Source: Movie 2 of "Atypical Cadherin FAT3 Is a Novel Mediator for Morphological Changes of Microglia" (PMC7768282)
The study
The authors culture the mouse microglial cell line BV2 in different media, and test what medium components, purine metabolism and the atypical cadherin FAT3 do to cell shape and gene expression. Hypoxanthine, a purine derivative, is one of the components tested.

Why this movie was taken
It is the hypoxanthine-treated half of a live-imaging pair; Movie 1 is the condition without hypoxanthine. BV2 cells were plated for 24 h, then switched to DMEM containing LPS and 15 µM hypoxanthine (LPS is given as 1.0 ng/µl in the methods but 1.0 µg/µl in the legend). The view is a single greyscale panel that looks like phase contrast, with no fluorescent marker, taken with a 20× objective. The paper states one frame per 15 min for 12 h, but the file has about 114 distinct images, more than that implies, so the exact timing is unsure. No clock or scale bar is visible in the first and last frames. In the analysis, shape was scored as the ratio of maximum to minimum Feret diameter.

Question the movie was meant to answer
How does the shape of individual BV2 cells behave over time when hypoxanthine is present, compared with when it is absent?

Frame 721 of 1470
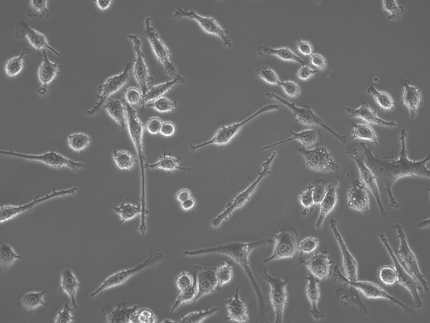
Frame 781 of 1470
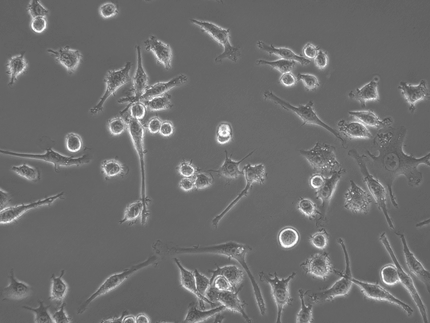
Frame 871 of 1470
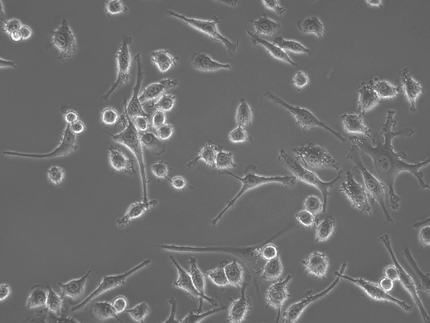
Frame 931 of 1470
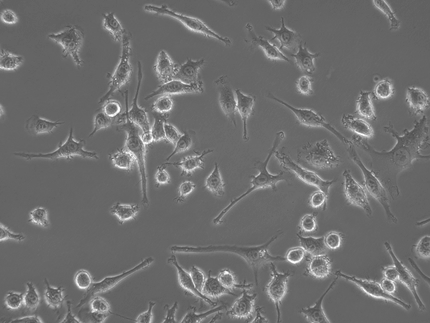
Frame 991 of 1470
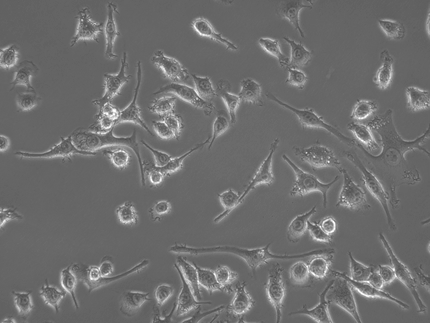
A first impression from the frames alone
A neighbour's arm touches the bridge between separating daughters (possible 'midwife' contact). At 781 the tailed cell points past a smooth mitotic-looking sphere. By 823 its front has shortened and turned, and its body abuts the newly divided pair. It stays attached at 865-871. At 906 the daughters have flattened and are joined by a thin bridge, and the tailed cell's pointed upward arm ends at that bridge. By 931 the sisters are apart and the arm remains as a spike. In Dictyostelium and Entamoeba, neighbouring 'midwife' cells are known to move to the bridge and help daughters separate. A macrophage-like cell could be doing this, sampling the midbody, or simply colliding. The contact geometry is visible; recruitment and help are inference from one event.

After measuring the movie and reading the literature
Neighbour's arm meets bridge between dividing microglial cells
In a dish of mouse microglia-like cells, a neighbour already beside a mother cell before division ended with one arm at the thin bridge joining the two daughters, one image before they were seen apart; the contact is real, but whether it was sought out or helped is untested.

The key tests of the midwife idea, recruitment and shorter abscission time, cannot be run on these movies: images are 15 min apart and there are two cases. One rough count even leans towards help. In 2 of 2 cases with an arm at a visible bridge the daughters were apart in the next image, against about 2 of 18 image steps without an arm (by eye). Both cases were noticed because the daughters parted, so this is a lead, not a result.

The contact itself is real. Movie 2 contains 49 distinct images, 12 h at 15 min; the event falls at 390-465 min. A tailed cell lies beside a second cell, which rounds up, cleaves by 811, and at 901 is two flat daughters joined by a thin bridge. The tailed cell's front shortens, turns up at 811 and stays near the groove at 841 and 871 while the pair moves. At 901 its arm meets the bridge; at 931 the sisters are apart and the arm is a spike. Grey levels place the arm at x 69-72 up to the bridge at y 131, with a dark spike in line beyond it, so it probably passes under or over the bridge (inference).

No approach is seen: outlines of the two cells already merge at 751, before rounding. Total separation took about 60 min, within the range of pairs without a neighbour at the bridge, about 30 to over 100 min. Cells with their halos cover 28-43% of the field, so 2 of about 20 bridge images with an arm is no more than crowding gives.

Movie 1, without hypoxanthine, has one similar case, 481-541, so it is not confined to hypoxanthine.

The source paper scores round and elongated shape; Figure 4, whose images stop at 180 min, and the text read do not report this. The nearest known behaviour is cytokinesis D in Dictyostelium: chance contact, capture at the furrow, passage beneath it, and division about a fifth shorter, in 2-4% of divisions. Passing beneath would therefore not refute help, as the first reader proposed. Entamoeba helpers rupture bridges in 14 of 40 divisions. Animal daughters also part unaided by crawling apart and abscission.

My reading is chance contact, perhaps held in the groove, without effect (about 68%); help about 15%. A test needs 1-min imaging with membrane and midbody labels, counting arms at bridges against random points and comparing abscission times.

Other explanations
Rival 1, mechanical help (like cytokinesis D): about 15%. For: arm appears to cross the bridge plane; daughters apart one image later in 2 of 2 cases against about 2 of 18 steps without an arm. In Dictyostelium the midwife passes under the furrow, so passing beneath does not refute help, contrary to the first reader's test. Against: total separation time not short (60 min, within range); both cases picked after the fact.

Rival 2, a cell already in contact is carried to the furrow by cortical flow, with or without help: about 10%. For: contact precedes division, then lies at the groove; in Dictyostelium 70% of attached cells move to the furrow. Against: furrowing fell within one 15-min step, so flow is unseen; the front turned on its own.

Rival 3, sampling or engulfing the midbody: about 5%. For: macrophage-like line; interphase cells engulf released midbodies. Against: no midbody, cup or vesicle resolved.

Rival 4, projection only, or a daughter's own process: about 2%. Against: arm is continuous with the tailed cell at 901 and remains as its spike at 931.

Repeated frames were identified and no splice or focus change crosses the event.

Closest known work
Nearest: PMC6562445 (opened), Dictyostelium cytokinesis D. Same: a neighbour meets a dividing cell by chance and ends at the furrow, crossing it. Differs: 1.8-4.1% of divisions by density, cytokinesis shortened from 183 to 143 s, whole cell passes under the furrow. What is left as new: an arm, not a whole cell, at a late bridge in a mammalian microglial line, two cases, no effect shown.
PMC2659751 (opened at passages): Entamoeba histolytica, 14 of 40 divisions completed with helper cells rupturing the bridge.
PMC9730121 (opened at passages): abscission mechanics; daughters crawl apart and pull the bridge; crowded HeLa have rapid abscission. No midwife case in the passages returned.
PMC6639393 and PMC7994562 (opened at passages): non-sister cells engulf released midbodies, after abscission.
PMC5823655 (search result only): tension-induced abscission in human fibroblasts.
Searches (titles and abstracts only) returned no midwife-like contact in BV2, microglia or macrophages.

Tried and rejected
Automatic neighbour occupancy beside bridges: it detects the focal arm (1.0 on one side, 0.0 on the other) but also reads 0.7-1.0 at bridges with no neighbour, because daughters' bodies or hand-placed points enter the line; rejected as a count.
Separation-time comparison: not made as a statistic (15-min steps, sisters re-touch, identities lost in crowds, two cases).
Movie 1 E15 (apart within 15 min) was dropped from the no-contact range because a large cell lies close to that pair. Movie 2 D23, with a tailed cell lying along the pair, separated in about 60 min and shows no visible arm on a bridge; it neither supports nor excludes help. An earlier draft misstated that time and gave about 28 bridge images; corrected here.
The division list (about 26 usable in Movie 2, 15 in Movie 1) is by eye and incomplete; entries D28-D30 were not usable. Distances are in pixels, not calibrated. Hypoxanthine dependence was not tested.

